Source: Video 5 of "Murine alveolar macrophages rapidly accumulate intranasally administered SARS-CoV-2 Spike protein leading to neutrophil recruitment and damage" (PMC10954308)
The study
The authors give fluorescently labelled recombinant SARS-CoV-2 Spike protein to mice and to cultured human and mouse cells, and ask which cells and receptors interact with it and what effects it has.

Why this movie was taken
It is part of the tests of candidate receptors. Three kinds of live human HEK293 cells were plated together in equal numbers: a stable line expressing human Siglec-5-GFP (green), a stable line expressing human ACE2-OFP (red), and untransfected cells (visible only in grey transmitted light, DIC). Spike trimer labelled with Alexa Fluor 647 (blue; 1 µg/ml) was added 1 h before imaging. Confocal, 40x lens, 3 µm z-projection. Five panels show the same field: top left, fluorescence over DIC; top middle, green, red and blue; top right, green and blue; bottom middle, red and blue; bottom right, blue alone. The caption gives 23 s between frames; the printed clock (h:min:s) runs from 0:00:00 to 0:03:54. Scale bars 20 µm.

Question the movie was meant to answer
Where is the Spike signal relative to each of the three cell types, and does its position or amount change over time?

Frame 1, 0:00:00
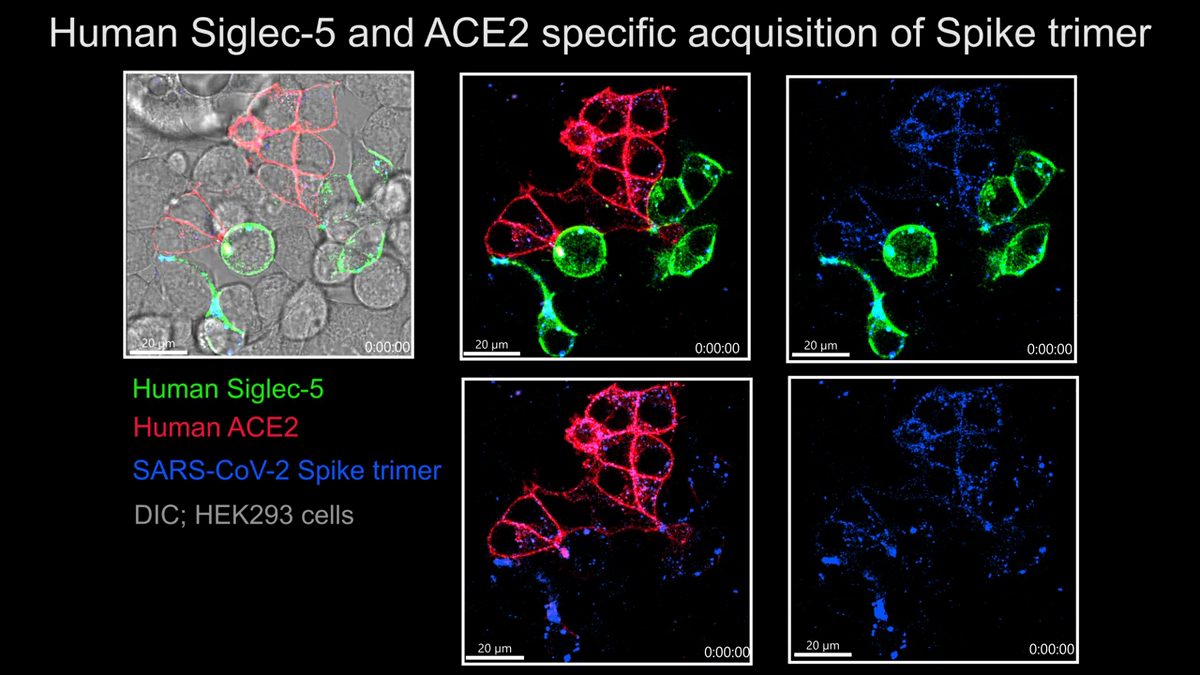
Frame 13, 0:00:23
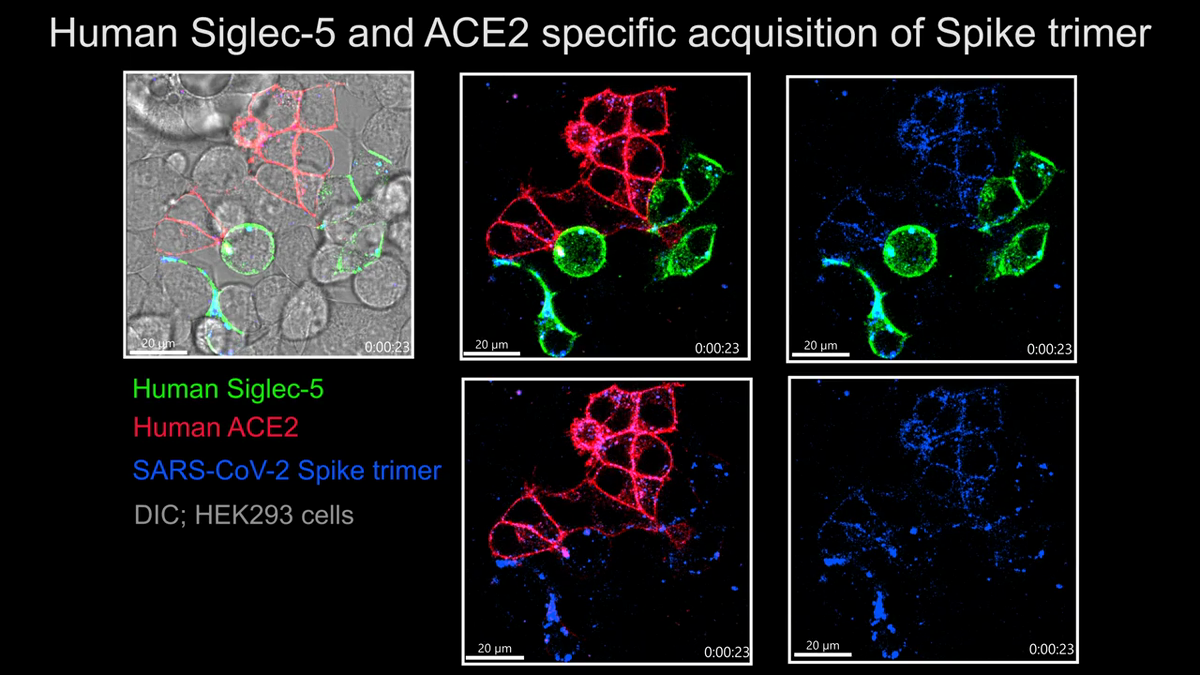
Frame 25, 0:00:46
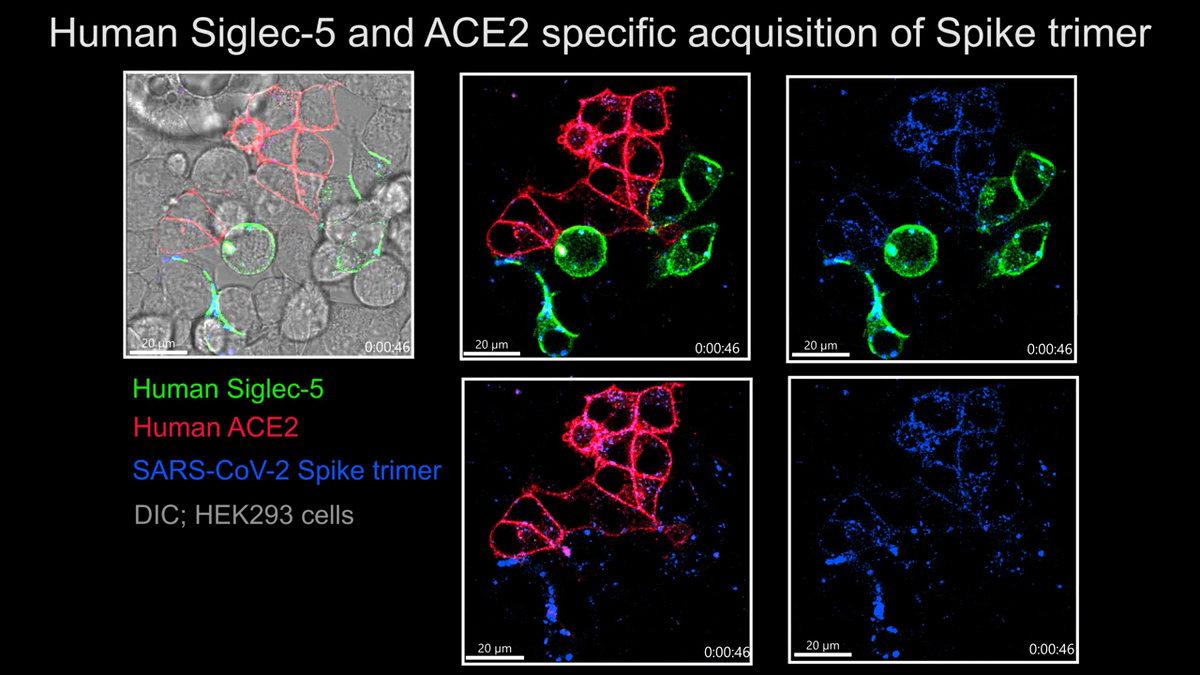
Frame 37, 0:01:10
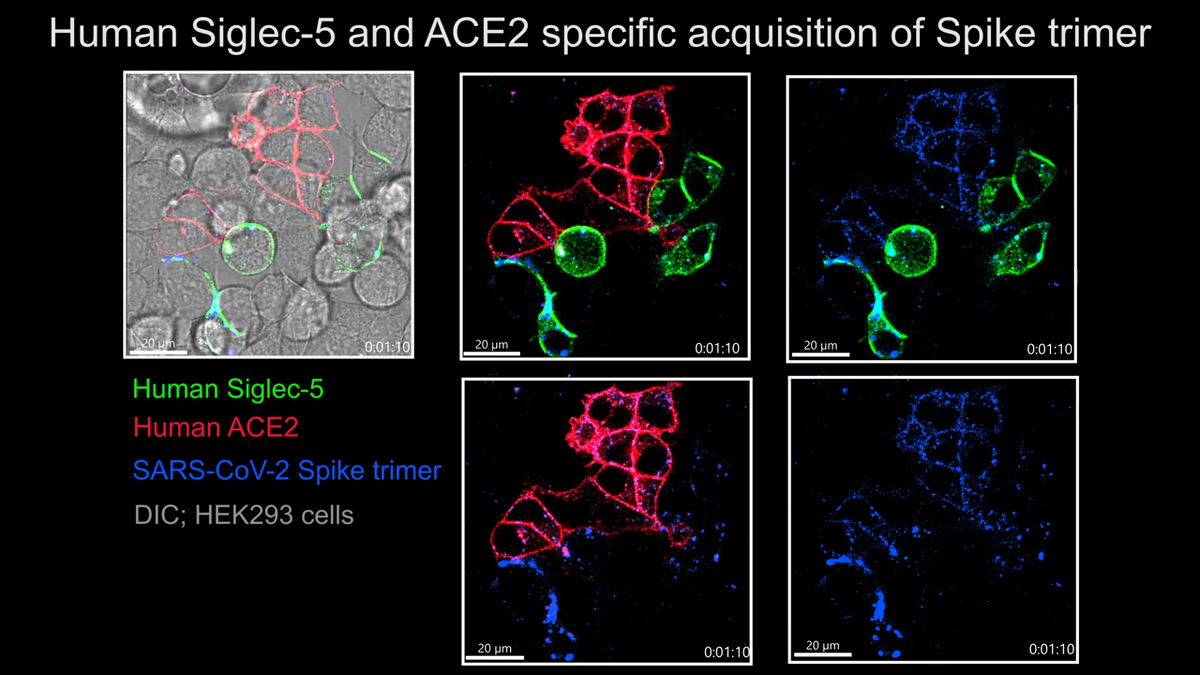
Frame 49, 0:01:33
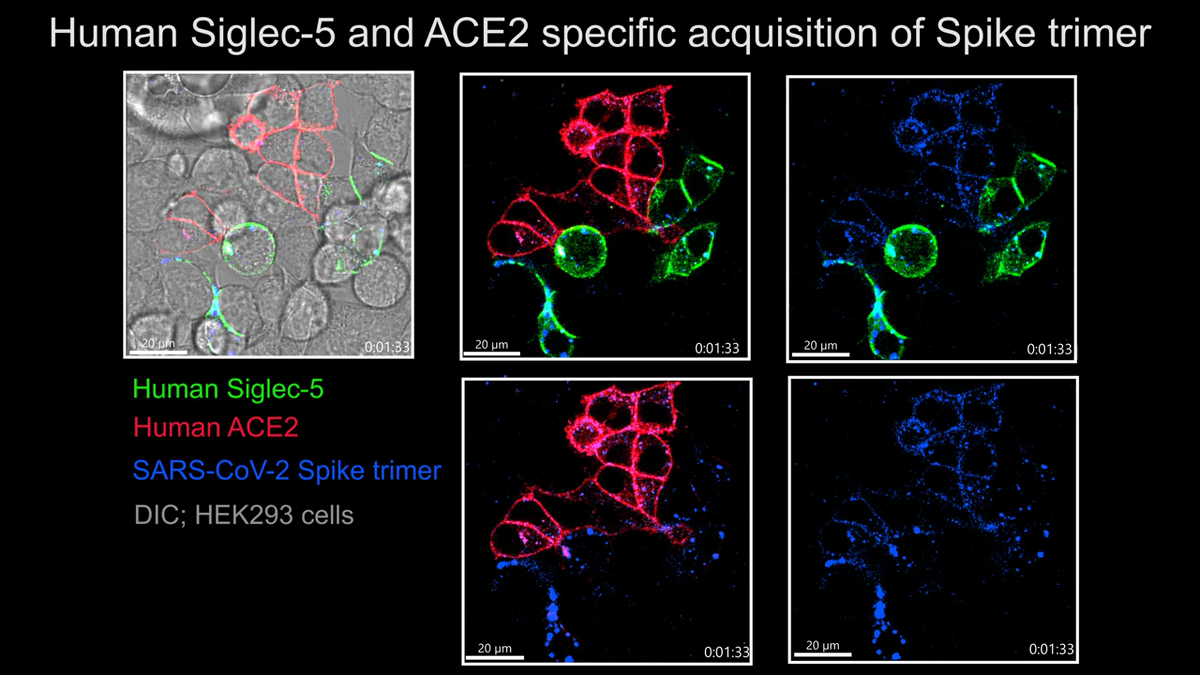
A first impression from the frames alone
Rounded Siglec-5 cell carries Spike on its ACE2-facing side, in a compact body that also bears ACE2 and Siglec-5. Seen: the receptor surrounds the whole rim, yet the main Spike patch stays for the whole movie at the ACE2 contact, where all three signals overlap. A smaller patch lies on the same arc and the opposite rim is almost bare. Known: Spike is trivalent and binds ACE2 through its receptor-binding domain, and a Siglec could bind its glycans. Inference: Spike held by ACE2 may be presented in trans to Siglec-5, or the Siglec-5 cell may have nibbled off a piece of Spike-loaded ACE2 membrane (trogocytosis). Either would be cooperation between two receptors on different cells, not two independent captures. Chance, an aggregate, or membranes overlapping within the 3 µm projection remain possible.

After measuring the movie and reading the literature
One triple-labelled spot where two cell types touch
In one rounded Siglec-5 cell touching ACE2 cells, a roughly 3 µm spot carrying Spike, ACE2 and Siglec-5 signals persists for four minutes, but it is a single clear case that cannot be told apart from overlapping membranes, an aggregate or a swallowed fragment.

This rests on one cell. Of four Siglec-5 areas in the field, one shows strong Spike polarity towards ACE2 cells and a clear triple-labelled body. The tests that would settle its nature (thin z-stacks, a membrane dye for the ACE2 cells, a surface quench, Siglec-5 cells at other edges) cannot be run on this movie.

What is seen: in all eleven real images a body about 3 µm across sits on the rounded Siglec-5 cell's left side, beside the meeting point of the small ACE2 group's membranes, bright for Spike, ACE2 and Siglec-5. The ACE2 signal is not leakage: equally green membrane and the large Spike patches of neighbouring Siglec-5 cells have little red. The body holds roughly 2.7-4 times the Spike of ACE2-only membrane of similar red, with clipping. The ACE2-bearing arc is 44% of the rim and holds 82% of its Spike.

What speaks against the first reader's stronger reading: Figure 7D shows the same cell at another time or plane with a clear Spike patch on the far rim and ACE2 fibres emerging beneath, so the polarity is not a fixed property. Spike share against area share near ACE2 is 0.71 v 0.45 here but 0.48 v 0.38, 0.34 v 0.30 and 0.19 v 0.18 elsewhere. Right at the ACE2 edge, within 4 px, Spike per Siglec-5 is raised in two areas, where the ACE2 cell's own Spike may contribute, and not in the rounded cell.

What the body is remains untested. Its Spike and ACE2 peak 1.4 µm inside the Siglec-5 rim, suggesting a fold or compartment, yet its red joins the ACE2 vertex at low threshold in every image, so it is not shown to be detached. I favour a Spike-rich ACE2 fold overlapping or indenting the cell (about 45%), then engulfed ACE2 membrane (25%), then an aggregate or debris (20%); bridging as cause of the polarity is about 10%. These are inferences, and no capture or transfer event was seen.

The paper prints this cell, but its line scan misses it and the passages read do not discuss the contact. The nearest paper opened shows Spike and ACE2 concentrating at contacts with spike-expressing cells; another shows Siglec-1 passing virus in trans, while Siglec-5 failed to capture virus there. Only the three-signal coincidence, in one cell, is left as new.

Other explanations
1. Transfer or engulfment of ACE2 membrane by the Siglec-5 cell (trogocytosis, trans-endocytosis), about 25%. For: compact, inside the rim peak, Siglec-5 in the same body, weak red bridge in some images (down to 24 of 255). Motion followed the Siglec-5 cell slightly better than the ACE2 patch (rms step 1.22 v 1.72 px), and at frame 73 the body moved up 3.3 px while the ACE2 patch moved down 2.2; both are near tracking noise. Against: 0 transfer events seen, continuity not excluded, no comparable red in the large Spike bodies of the other Siglec-5 cells away from the junction.

2. Aggregate, autofluorescent debris or a dense endosome, about 20%. For: bright in all channels, one clear case, Spike patches of similar or larger size elsewhere (up to 394 px), and Fig. 7D resolves the body into unequal yellow and cyan parts. Against: those other Spike bodies lack red.

3. Spike bridging in trans as cause of the polarity, about 10%. For: the rounded cell's arc; within 4 px of ACE2, Spike/Siglec-5 is 1.39 v 0.75 for the neck cell and 0.51 v 0.22 for the upper-right cells. But these edge pixels can include the ACE2 cell's own Spike, especially upper right, where red averages 99. Against: 0.21 v 0.24 in the rounded cell itself and 0.24 v 0.22 in the lower-right cell at the same distance; the neck cell's largest patch is more than 14 µm from ACE2; polarity within 5 µm is marked in 1 of 4 areas; Fig. 7D has far-rim Spike.

4. Bleed-through or clipping: excluded as the source of red; clipping prevents true ratios.

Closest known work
Nearest: PMC10507024 (opened). Cells expressing spike that meet ACE2-GFP cells concentrate ACE2 and Spike in synapse-like contacts, 10-20 µm. Same: Spike and ACE2 concentrated at a contact. Different: membrane-expressed fusogenic spike and no Siglec; here a soluble stabilised exodomain and a 3 µm body. Left as new: only the coincidence of soluble Spike, ACE2 and Siglec-5 at a contact, in one cell, mechanism unknown.

PMC8591443 (opened): Siglec-1 gathers virus into surface-connected compartments and passes it in trans. In its Raji assay Siglec-5 did NOT capture virus, which lowers the prior for bridging. Virions, not protein.

PMC8136665 (opened): DC-SIGN and L-SIGN promote trans-infection; no triple-label contact in the passages read.

PMC9595563 (opened): LRRC15 on ACE2-negative cells inhibits entry into ACE2 cells in trans; no contact body in the passages read.

PMC3946293 (opened): VE-cadherin internalised by the neighbouring cell; precedent for trans-endocytosis, different protein and cells.

PMC9115585, PMC7769856 and PMC8776790 (not opened; seen): ACE2 on extracellular vesicles, a possible carrier.

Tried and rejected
GFP or AF647 bleed-through as the source of red (rejected). Panel misregistration (1 px or less). Contact polarity as a general property of Siglec-5 cells (marked in 1 of 4 areas; edge enrichment within 4 px clear in 2 of 4 areas and absent in the rounded cell). Proof of detachment by red continuity (fails). Motion tracking to assign the body to one cell (difference too small). Growth or loss of body Spike over four minutes (flat). Bare opposite rim as a stable property (contradicted by Fig. 7D). The weaker triple spot at the right-hand junction (red 80-121, blue 161-202, green 141 to 37) is a multi-cell overlap, not a clean second case. No formal rotation or permutation test was run; with one cell it could not establish a general effect.

